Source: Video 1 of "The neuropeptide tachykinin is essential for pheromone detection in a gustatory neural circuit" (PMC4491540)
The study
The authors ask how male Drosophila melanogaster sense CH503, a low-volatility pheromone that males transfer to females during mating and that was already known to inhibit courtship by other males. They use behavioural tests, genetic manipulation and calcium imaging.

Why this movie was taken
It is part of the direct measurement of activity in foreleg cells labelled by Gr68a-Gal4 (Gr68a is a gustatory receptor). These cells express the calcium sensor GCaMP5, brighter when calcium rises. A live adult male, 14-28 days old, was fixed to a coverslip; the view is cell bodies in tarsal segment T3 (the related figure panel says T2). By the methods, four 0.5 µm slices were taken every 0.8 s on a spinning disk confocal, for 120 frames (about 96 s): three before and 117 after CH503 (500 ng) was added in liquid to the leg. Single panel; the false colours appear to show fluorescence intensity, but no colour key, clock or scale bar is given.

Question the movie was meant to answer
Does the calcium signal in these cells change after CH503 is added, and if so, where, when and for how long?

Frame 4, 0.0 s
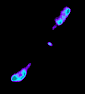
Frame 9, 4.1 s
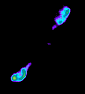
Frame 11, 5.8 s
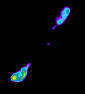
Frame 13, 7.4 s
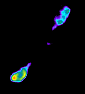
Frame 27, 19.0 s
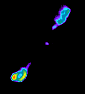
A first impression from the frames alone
The small spot glides about one spot-length in one direction and settles as the somata reach their plateau. Frames: the spot does not simply fade and return. From 0.0 s to about 40-45 s it moves steadily the same way, fast at first and then slowing, and stays almost fixed to 96 s. Its long axis also changes tilt between 0.0 s and about 30 s. The somata shift much less. This revises my note that a different piece of neurite replaced the first, because the displacement is continuous. Inference: an oblique neurite crossing a thin imaged volume moves sideways when the tissue shifts in depth, so the glide may be a built-in gauge of slow settling after liquid was added. Its time course resembles the rise to plateau in both somata, so settling could contribute to the apparent response. The glide ends by about 45 s, whereas the upper body falls only later, so the fall is harder to blame on the same movement. Alternatives are a pulled or sliding neurite, or a labelled object moving through the leg.

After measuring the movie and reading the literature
Labelled spot slides as leg cells brighten
In one recording of a fly's leg, a small labelled spot between two taste-organ cells slides about one micrometre over roughly 40 seconds after a pheromone is added, probably because the leg shifts slowly under the microscope, and one of the two cells has almost finished brightening before most of that slide happens.

The decisive tests are missing: no z slices, no calcium-insensitive marker and no solvent movie are supplied. So the motion below is measured, and its cause is inferred.

After CH503 is added, two cells in one leg brighten and one speck of label between them moves. The movement is real: 4.3 pixels, about 1 um, with jitter below 0.2 pixel and a turn from about -19 to +43 degrees. A mixture of two fixed spots does not reproduce the intermediate frames, while one shifting spot does, and synthetic tests confirm the measurement can tell these apart. The first reader's description holds, except that speed is uneven, with a second fast stretch at frames 22-28.

The first three frames are black and the figure's bar runs from 0.60 to 2.07, so this appears to be a floored dF/F map. The baseline is invisible, and a jump at liquid addition cannot be told from a calcium response. The raw inset of Fig 3C contains the speck.

The likeliest cause (about 60%) is a slow shift or tilt of the leg relative to the thin imaged volume, cutting an oblique neurite at a changing place. The speck dims and then brightens, and the lower soma's dark centre deepens while its brightness is flat. But that match is mostly a shared trend (rho 0.92, 0.28 after detrending). A faint second lobe beside the speck stays put, and I withdraw my earlier claim that it drifts away. In-plane pulling of the neurite remains a serious rival (about 25%).

Does settling explain the response? For one of two cells, mostly not: the lower cell has made 97% of its rise by frames 18-22, when the speck has covered 30% of its path. For the other, it may contribute: the upper cell makes 31% of its rise during the later glide. The early part of the glide overlaps both rises and is not excluded. The first reader's point that the late fall is harder to blame on movement is not secure, since the lower soma creeps on after the speck stops.

Neither other movie shows a comparable glide: Video 3 drifts about 1 pixel and Video 2 is steady until saturation. The passages I read describe no registration or reference marker, though averaged solvent controls protect the group result. Depth-motion artefacts are well known. This is a real but ordinary movement, useful as a caution for one recording.

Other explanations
1. Neurite pulled or sliding in the imaging plane by tissue or haemolymph movement (about 25%). For: same continuous path; neighbours do not follow. Against: does not by itself explain dimming then brightening or the change in the lower soma's section. Not separable without z slices.
2. A moving zone of calcium rise along a stationary neurite, which a thresholded dF/F map would show as a glide (about 8%). For: the movie is dF/F and the fixed second lobe allows a fixed structure. Against: compact spot that does not lengthen, turning tilt, about 0.02 um/s.
3. A labelled object travelling in the leg (about 3%). Against: it stops and stays for about 45 s, in line with the cells.
4. Two fixed pieces exchanging brightness (about 2%). Against: crossfade test.
5. Display artefact alone (about 2%). The floor can bias the amount, but does not readily make a 4 px march with sub-0.2 px jitter.

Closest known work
Nearest: PMC7318612 (opened). z-motion of a few microns in mouse cortex makes sub-micron boutons brighten or dim while roughly 10 um somata change little; corrected using a second-colour reference volume. Same: small structures are the depth-sensitive ones. Differs: behaviour-driven mouse brain motion; no lateral glide used as a gauge. 
PMC9518861 (opened): motion and deformation create GCaMP artefacts, addressed with an RFP channel. 
PMC3571953 (opened): tarsal taste neurons imaged with GCaMP3 in a cut, embedded leg; nothing on drift in the passages returned. 
PMC4491540 (source, opened): shows the spot, does not mention its motion in the passages read. 
Left as new: only this instance, in this movie. Six searches found no report of it.

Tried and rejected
Withdrawn after rechecking: the claim that a second lobe drifts the opposite way, as a fork would. The window clipped the main spot's tail; by local peak it moves only about 0.3 px in 19 frames. Weakened: lower-soma structure tracking the glide; rho 0.90 is mostly trend, and with the floor left out it had no relation in frames 4-18 (rho -0.31) and kept falling after the glide. Other checks: crossfade of two fixed spots (rejected); shared frame-to-frame flicker (high-pass correlations 0.10-0.12); rank correlation of soma signal with spot position (lower -0.67, upper -0.76 in frames 4-47) set aside as shared trends; rigid field translation (somata do not follow); repeated frames (only the black ones). A single exponential fits the glide poorly. Raw inset position is undated and too coarse. The first crop cut the spot off, redone in a check.

